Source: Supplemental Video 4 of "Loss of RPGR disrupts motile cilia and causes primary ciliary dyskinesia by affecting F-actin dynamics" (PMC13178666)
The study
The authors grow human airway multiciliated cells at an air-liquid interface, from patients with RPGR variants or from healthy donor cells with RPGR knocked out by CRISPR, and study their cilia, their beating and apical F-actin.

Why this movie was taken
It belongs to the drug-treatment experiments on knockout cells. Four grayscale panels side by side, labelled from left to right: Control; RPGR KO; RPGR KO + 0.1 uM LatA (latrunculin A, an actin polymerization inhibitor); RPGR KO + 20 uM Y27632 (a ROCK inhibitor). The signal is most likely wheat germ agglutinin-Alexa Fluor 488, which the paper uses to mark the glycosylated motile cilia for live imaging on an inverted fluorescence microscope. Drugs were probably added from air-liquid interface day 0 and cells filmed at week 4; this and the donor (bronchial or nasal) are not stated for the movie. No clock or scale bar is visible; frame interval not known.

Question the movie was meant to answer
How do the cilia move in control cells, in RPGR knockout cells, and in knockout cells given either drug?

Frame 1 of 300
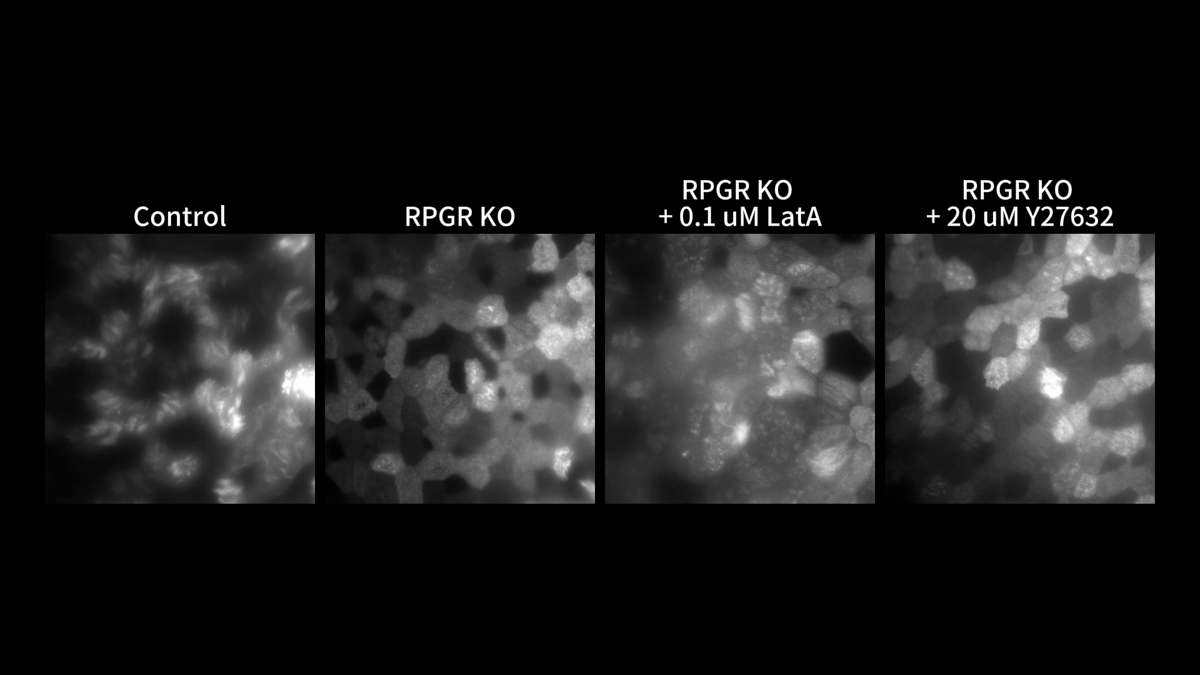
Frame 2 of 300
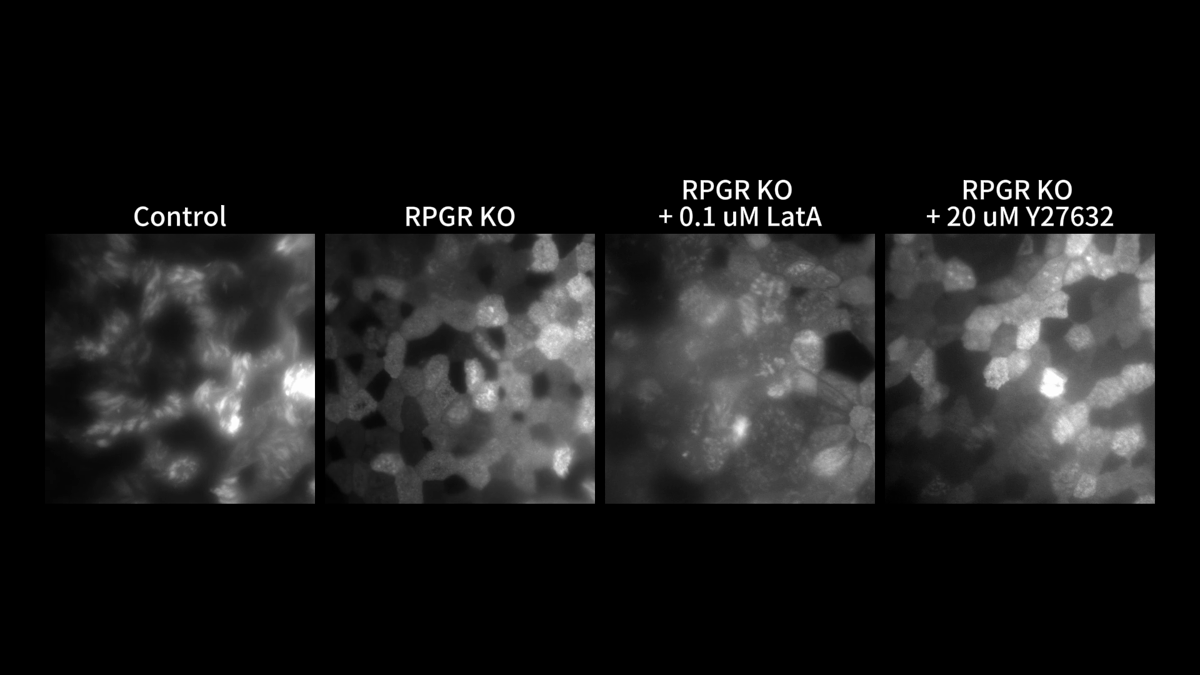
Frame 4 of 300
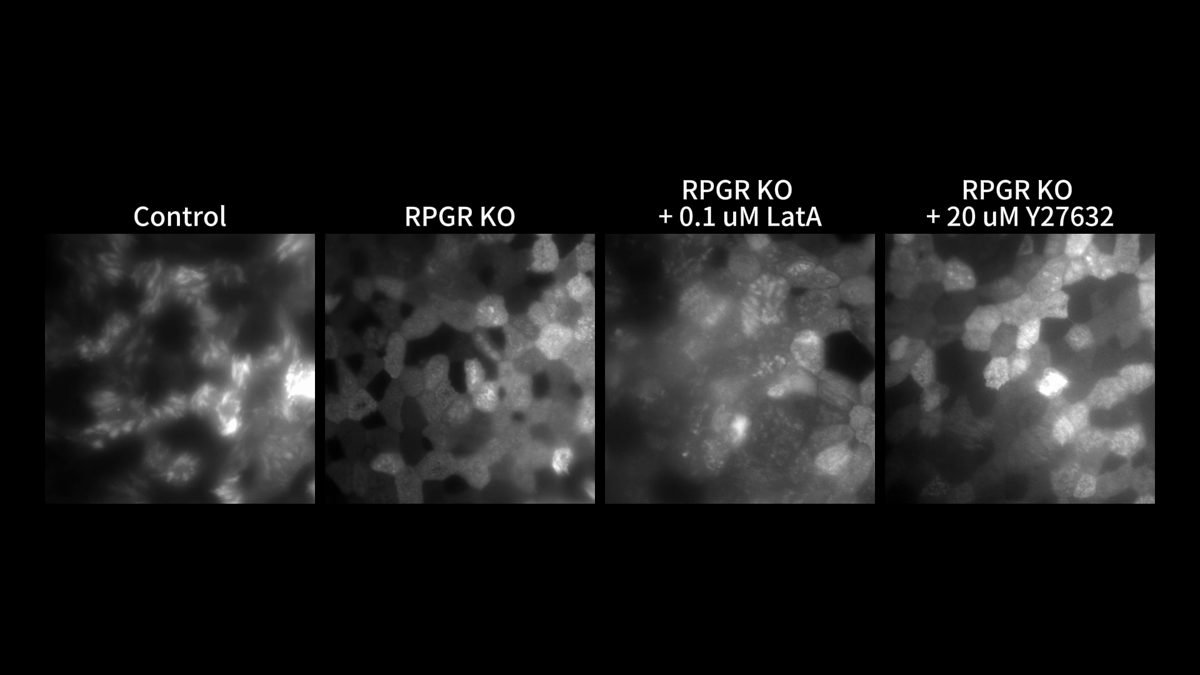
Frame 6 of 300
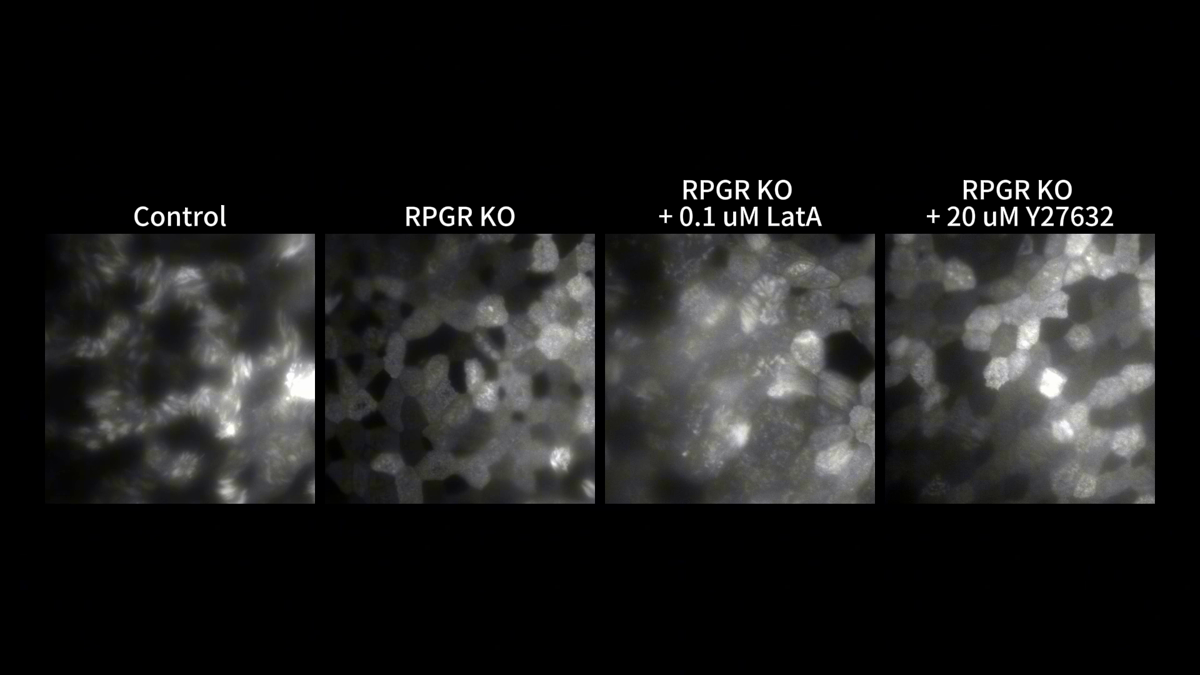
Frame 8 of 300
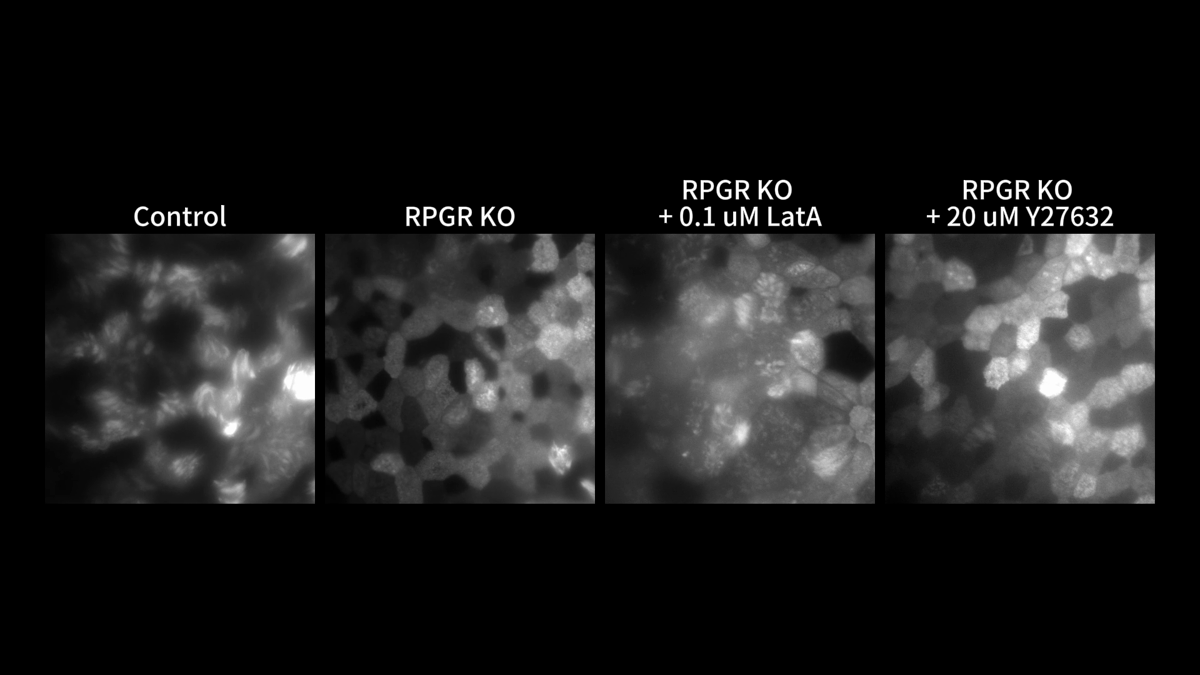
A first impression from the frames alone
A large ciliary fan swings around a bright knob that stays fixed for the whole recording. The fan opens and closes to a blunt block, but the bright knob at its narrow end stays at the same place in every close-up, from frame 1 through frames 35, 110, 222 and 299. A normal multiciliated cell spreads its basal bodies over the whole apical face, so one pivot for a whole bundle is unusual. Two readings fit: basal bodies docked in a compact patch at one side of the cell, with the cilia radiating from it, or free tips stuck together by mucus or lectin while the roots move the rest. The first would mean LatA restores ciliation without restoring basal-body spacing, which also depends on apical actin. The notes describe the swing but not the pivot.

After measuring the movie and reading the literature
Fixed patch beside beating cilia; pivot not shown
In one cell, a bright speckled patch stays still beside a beating tuft of airway cilia, but the tuft's light slides back and forth in a line as other tufts do, rather than swinging around the patch, so a single hinge or clustered ciliary roots is not shown, though roots under the patch are not fully excluded.

The test that would settle this, a basal-body stain of the filmed cell, cannot be run on a movie, and one motion test I relied on turned out weaker than I thought.

Airway multiciliated cells normally spread their cilia over the apical face, so a tuft hinged at one point would be odd. The first reader saw a hinge in one LatA-treated RPGR knockout cell. I removed repeated frames and a brightness flicker of about 10% first.

In this one cell the bright knob is real and still. Its texture shifts by no more than 0.08 px over the beat and correlates 0.9997 from start to end, while the moving block on the same measure falls to -0.15. It is a patch of several spots. The opening to a blunt block is also real, with a period of 4.32 unique frames.

The tuft does not swing around the knob in the image plane. A synthetic wedge doing so changes direction by 30 degrees or more and distance by at most 1.1 px. The real light moves from 15 to 35 px away and turns 11 degrees. Six of six other bundles measured, from all four panels, also move along a line.

That does not settle where the roots are. A synthetic tuft rooted at the knob and tilting out of the plane also traces a line, and no retracted light passes beyond the knob, which suits that reading. Against it, the midpoint of the motion is 23.7 px from the knob, the line misses its centre by 5.7 px, and 13% of the retracted light falls on it against 33% in the synthetic. This is moderate evidence, not exclusion.

What the knob is stays inferred. WGA-bright cells that do not beat are common, and a neighbouring crescent cell has a granular still body under a moving cap. But the knockout and control bundles I measured lack a bright still part. A static patch of cilia or surface glycans is most likely; stuck tips remain possible because the apical side faced the coverslip under a high lectin dose. The blunt edge follows a cell border.

The paper cites this video for frequency, waveform and coordination, plots static and rigid beat after LatA, and shows bead transport. The panels I viewed show no basal-body spacing after LatA. Tighter centriole patches after actin loss are published in ependyma. One cell, no repeat in two other lectin movies and no root marker leave nothing new shown.

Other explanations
1) Basal bodies in a compact patch at the knob, tuft beating out of plane: about 15%. For: fixed, compact, motion on one side only; rooted synthetic also linear; actin loss tightens centriole spacing in ependyma. Against: retracted light puts 13% on the knob vs 33% in the synthetic, centroid 13.0 px away, axis 5.7 px off centre; these depend on geometry and are weak. Fixed LatA cells in Figure 7A look ciliated over broad areas (by eye). In-plane swing form: excluded.
2) Tips or a few cilia stuck by lectin, mucus or coverslip contact: about 20%. For: apical side faced the coverslip, 100 ug/ml WGA. Against: mucus rinsed; separate fixed spots that never shift by more than 0.08 px.
3) Something else, such as a separate static cell or debris: about 5%.
Contributing factor, not exclusive: blunt block shaped by the cell outline or neighbour overlap. The cell across the border flickers at the same frequency, coherence 0.99; coupled beating not excluded.
Drift and saturation are excluded as causes of the fixed knob.

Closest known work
Nearest opened: PMC5996024 (passages): cytochalasin-D on ependymal cells gives smaller centriolar patches and cilia tufts and slightly smaller inter-centriolar distance, noted as earlier described in Xenopus. Same idea as the clustering reading; differs in drug, tissue and direct centriole staining. PMC13178666 (opened): source; static and rigid modes, not this cell. PMC10933483 (opened, passages): ependymal basal bodies cluster asymmetrically, tracheal ones are aligned; no latrunculin passage found. PMC4595761 (opened, passages): actin network and basal-body anchoring; no pivoting tuft. PMC7690114, PMC11011699 (not opened, abstracts only): altered beat in PCD. Left as new: nothing shown; only an untested possibility in one cell.

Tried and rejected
Streak-convergence fit for the fan apex: fell on box margins and borders, discarded. Automatic survey for static patches beside motion: hits in 10 of 12 panels, many edges or blur, guide only. Patient 28 lookalikes: saturated. My own first use of the straight line as evidence against roots at the knob: withdrawn after the out-of-plane synthetic. Conserved moving light (within about 6%) fits either reading and is not used as evidence. Radius vs angle bins: 59% vs 36% of variance, only suggestive. Hertz not given: playback scaling uncertain. Fan at (830,460) viewed and rejected as the target.

